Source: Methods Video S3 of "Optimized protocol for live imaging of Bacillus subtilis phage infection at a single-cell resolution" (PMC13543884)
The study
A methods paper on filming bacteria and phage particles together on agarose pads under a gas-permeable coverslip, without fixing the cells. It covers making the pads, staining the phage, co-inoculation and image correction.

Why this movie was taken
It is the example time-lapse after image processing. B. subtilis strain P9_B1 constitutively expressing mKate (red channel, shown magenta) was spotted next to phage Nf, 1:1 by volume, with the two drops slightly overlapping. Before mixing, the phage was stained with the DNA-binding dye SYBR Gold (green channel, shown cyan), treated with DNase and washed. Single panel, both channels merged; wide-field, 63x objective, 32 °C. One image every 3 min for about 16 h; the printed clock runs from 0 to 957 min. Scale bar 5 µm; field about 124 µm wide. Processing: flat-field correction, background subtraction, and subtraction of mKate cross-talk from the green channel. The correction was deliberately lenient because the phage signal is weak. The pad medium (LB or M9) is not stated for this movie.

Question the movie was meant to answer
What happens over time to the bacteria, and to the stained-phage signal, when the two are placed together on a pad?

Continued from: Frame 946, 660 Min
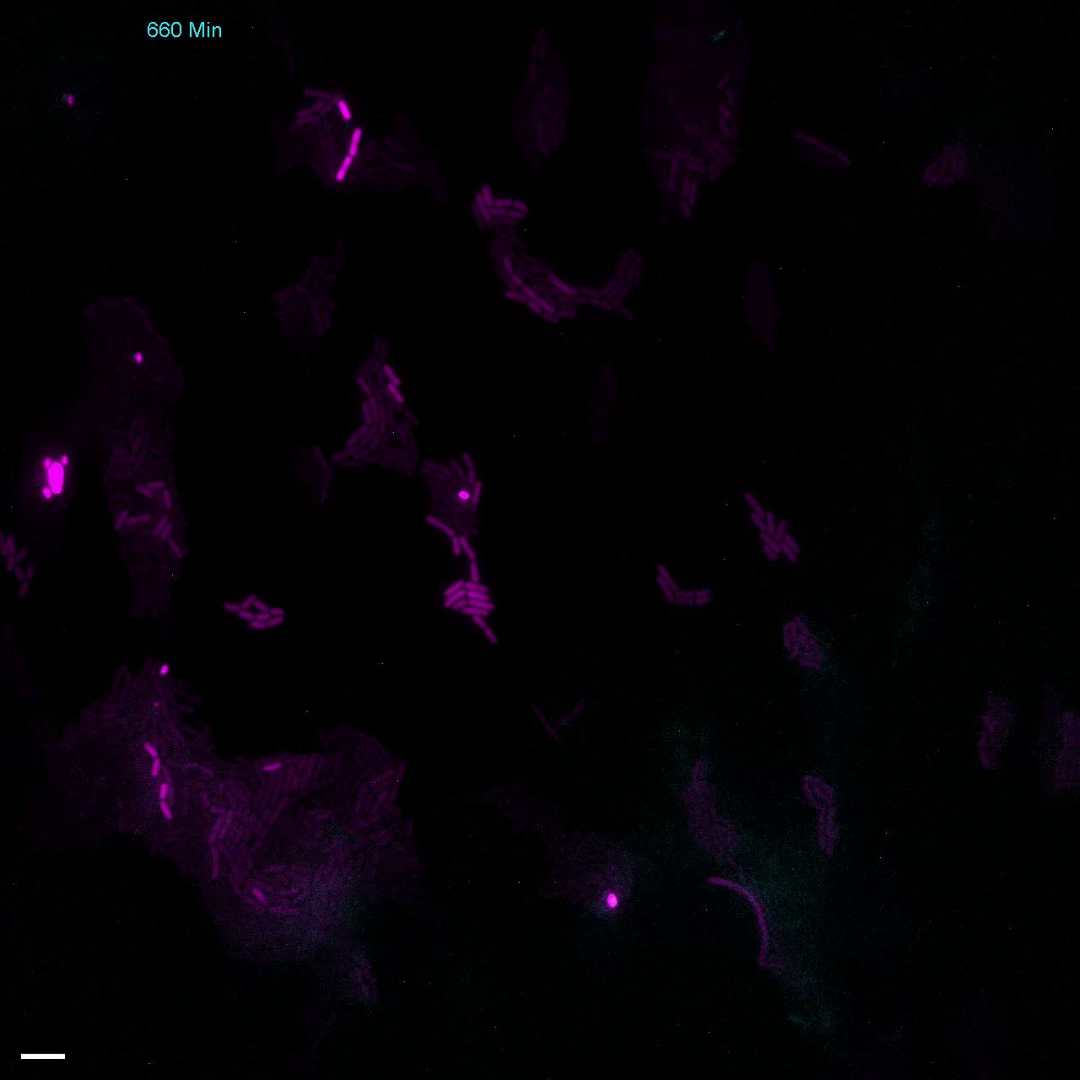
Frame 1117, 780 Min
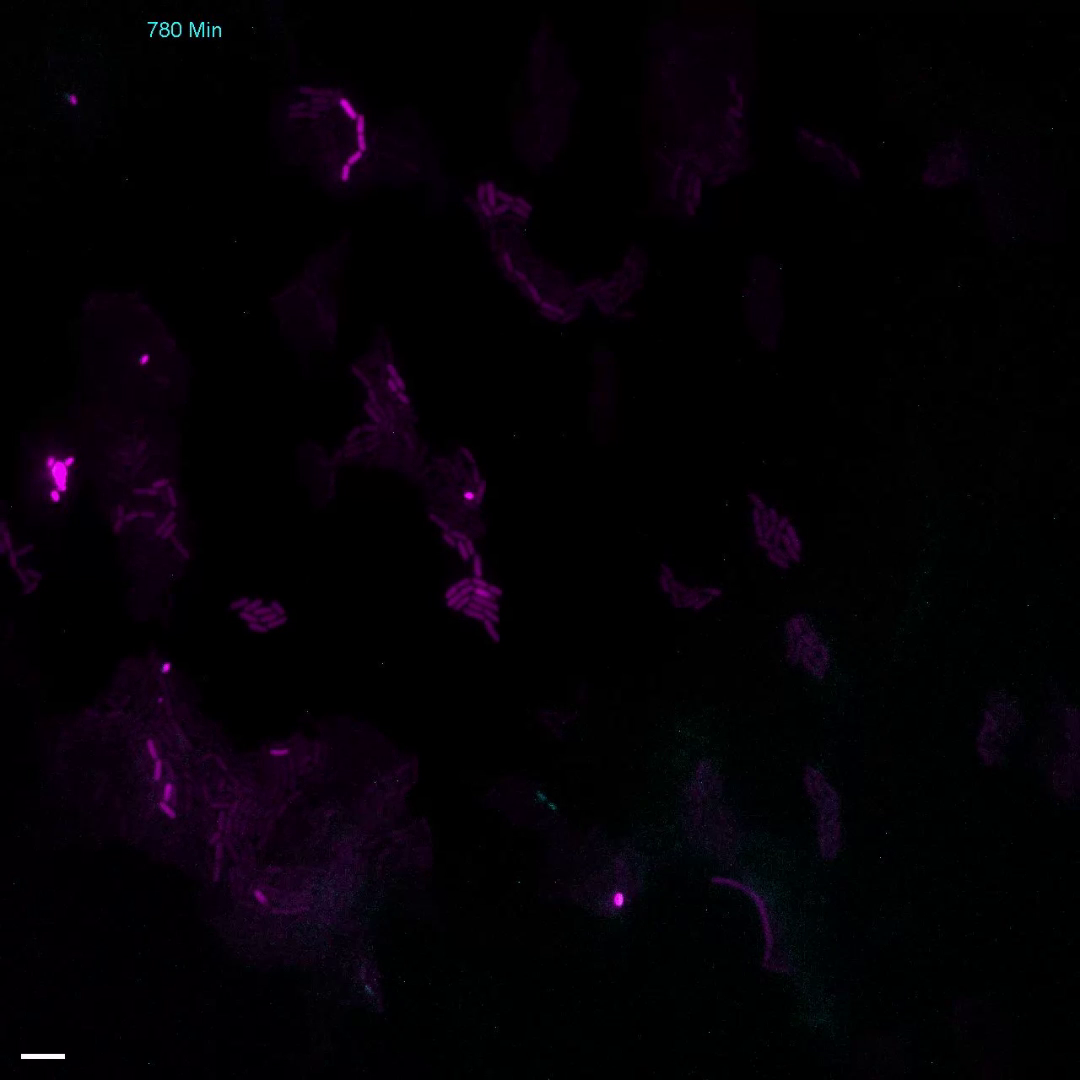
Growth slows again but still edges ahead of loss, and the population changes only gradually. The isolated left-hand ring closes into a compact raft of parallel rods, gaining about 16% in area; the thick central stack and several right-hand clusters gain about a quarter to a third. The bright chain in the upper-left group lengthens and bends as its cells push end to end. Doubling times run to about 5 to 9 h, probably as nutrients dwindle.

Losses continue elsewhere. The arc-shaped colony below the upper-centre cluster loses many rod outlines, leaving mainly a file along its outer edge, and the small V-shaped chain fades to a trace. In the long left-hand colony dim rods blur into a smooth film around a few bright survivors. A dyed pair near the lower centre marks newly permeable cells; Nf lysis and starvation autolysis remain indistinguishable. The dyed rod in the tall upper colony is gone.

The fan-shaped colony's right edge creeps outward by 1 to 2 µm while its outlines blur, consistent with dim regrowth or spreading remnants. Its bright rods barely lengthen, although one turns and shifts, probably moved by neighbours. The brightest clump narrows, but most isolated compact bodies persist, still favouring dormancy.

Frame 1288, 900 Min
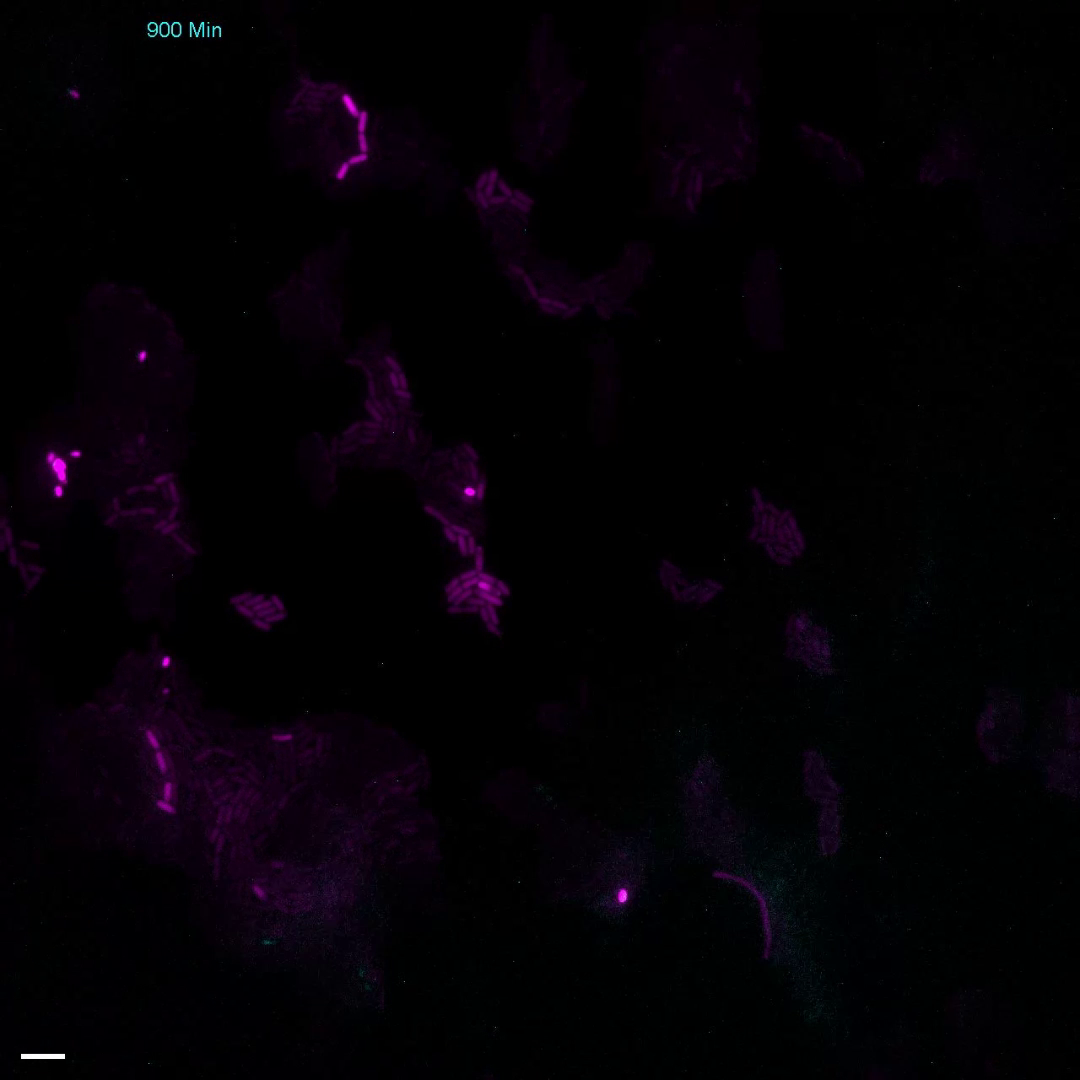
The population is near standstill: slow growth persists in a few survivors, and loss is now occasional. The left-hand raft keeps essentially the same rods and outline for two hours, while the thick central stack widens only slightly. Exhausted nutrients probably limit both sides, because Nf replication needs an active host; residual phage resistance is still untested.

In the fan-shaped colony, dim rods become easier to resolve in the centre and right lobe, and the right edge creeps out about another micrometre. This favours intact, weakly fluorescent survivors over remnants, although focus may contribute. Its bright rods hardly lengthen but swing into a smoother arc, probably pushed by dim neighbours.

Some decline continues. The zigzag chain in the tall upper colony fades, and the dyed pair near the lower centre dims to a trace. A newly dyed rod at the fan's lower margin probably marks one more permeable cell, from Nf or autolysis. The brightest clump shrinks into separate bodies and the upper-left compact body dims, so dormancy may not explain all of them.

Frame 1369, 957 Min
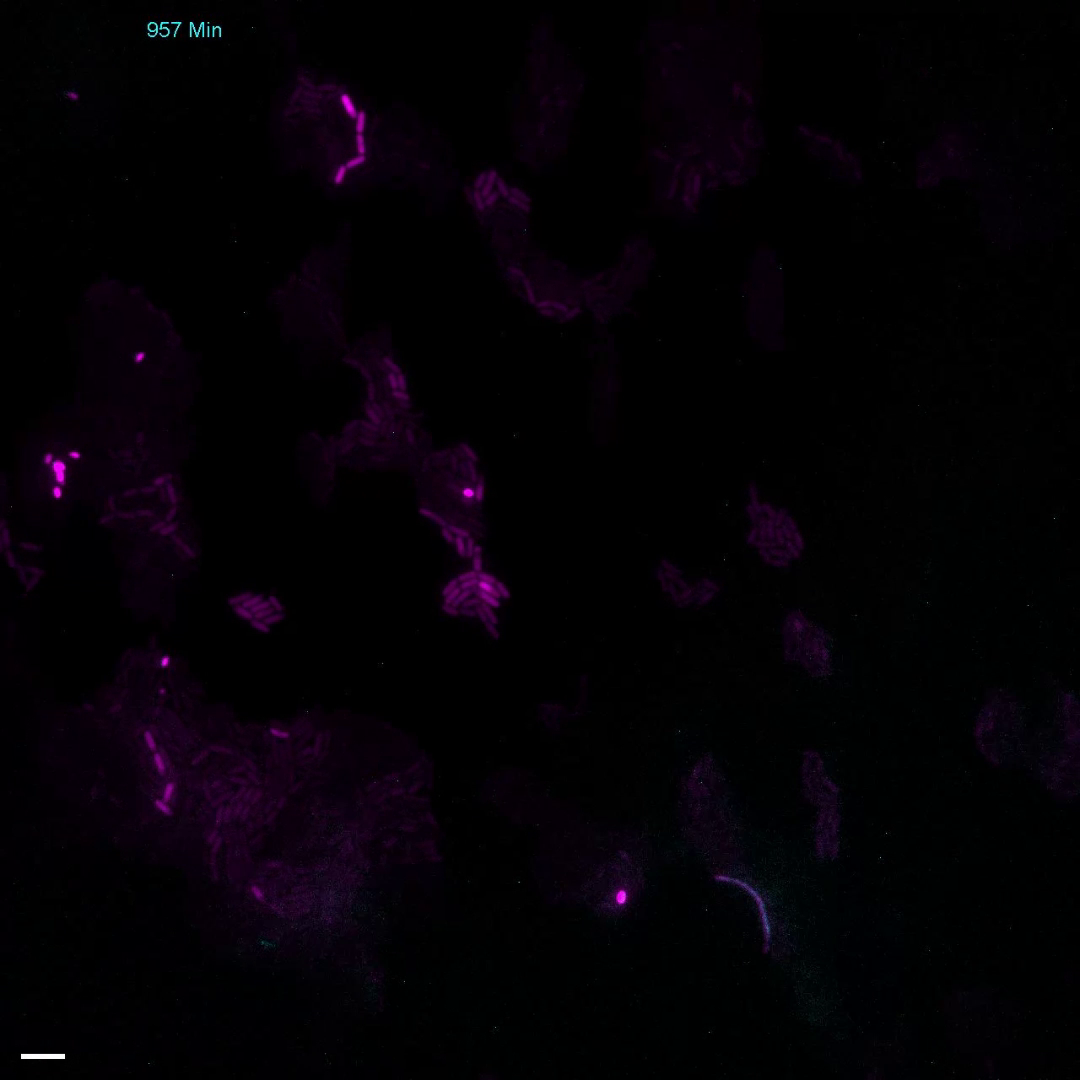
The population ends near standstill, but one long-lived survivor now fails. The slim curved chain in the lower-right haze keeps its shape and mKate, without extra dye, through 954 min; at 957 min, the final timepoint, its green signal is almost fourfold higher along most of its length, with little gain at its lower tip. Neighbouring groups do not brighten, so local membrane permeability is likelier than cross-talk. Dye entering before mKate escapes matches the order seen in the first wave. Such a long stretch changing within 3 min suggests a shared cytoplasm or synchronised failure of linked cells. Late Nf lysis is possible, but starvation autolysis fits as well, and recording stops before any burst could be seen.

Elsewhere, the left-hand raft and central stack barely change, and the dyed rod at the fan's lower margin fades. The movie therefore ends with most early microcolonies reduced and slow-growing or arrested survivors remaining. Whether they resist Nf or merely support it poorly while starved cannot be told here.

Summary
The movie shows a race between a rod-shaped host that builds microcolonies and what is most likely lytic Nf. mKate marks cells that keep their contents, and SYBR Gold ends up marking mostly exposed DNA. The bacteria first win, doubling in about 40 min, but growth slows sharply by about 54 min, before most deaths. One rod lyses at 36 min; from 54 to 78 min scattered rods take up dye and lose mKate, timing that fits a first round of holin–endolysin lysis. mKate-filled area peaks near 90 min and halves by about 250 min. Killing is lopsided: right-hand groups lose half by about 160 min, the lower-left fan-shaped colony only by about 370 min. Losses start at exposed edges and reach colony interiors by 228 min. Reinfection by unstained progeny is the likely driver, although virions are never resolved.

The fan-shaped colony, the last large refuge, loses whole lobes between 300 and 540 min but keeps dim rods. Meanwhile scattered survivors, several of them rods that had stalled, resume slow division, doubling in 2 to 4 h at first and slowing to near standstill by 900 min, probably nutrient-limited.

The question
The movie answers this partly. The bacterial fate is clear: growth (0 to 42 min), scattered lysis (mainly from 54 min), widespread loss (120 to 300 min), then patchy slow survival (540 to 957 min). The attribution to Nf is plausible from timing and position but unproven, because no phage-free control is shown and autolysis could explain late deaths.

The stained-phage signal is answered poorly. A few isolated puncta match the size of stained phage filmed alone, but cannot be told from small aggregates. One fades without touching a cell, another seems to move away, and no adsorption or injection is resolved. A diffuse signal rises in living cells by 12 min, mostly on the side that later dies first, and is gone by about 54 min; free dye entering cells fits best. Later the dye labels dying cells and released DNA, then fades, so it does not track phage multiplication.

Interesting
1. Several isolated rods stall early, then divide into chains; the central one resumes lengthening by about 120 min and becomes a stack still present at 957 min. A delayed growth state may spare cells from productive infection. The regrowth is clear; its cause is not. Regrown survivors could be rechallenged with Nf and sequenced, with phage-free pads run alongside.

2. In cells followed closely, dye enters before mKate escapes (63 to 75 min), and some dyed ghosts persist for over 30 min. Elsewhere a rod beside a lysed neighbour swells from about 156 min and bursts by 189 min, taking its attached rod with it. Membrane failure may precede wall rupture in infected cells, while released endolysin may attack neighbours from outside. Moderately sure of the order, unsure of the enzyme. Holin or endolysin mutants and a membrane-potential dye would test this.

3. Compact, bright mKate bodies persist while neighbours lyse, including one in the small central group from 0 to 957 min. They could be spores, other dormant cells or dead remnants; low confidence, since others vanish or shrink. Phase contrast, a sporulation-deficient strain and a germinant would separate these.

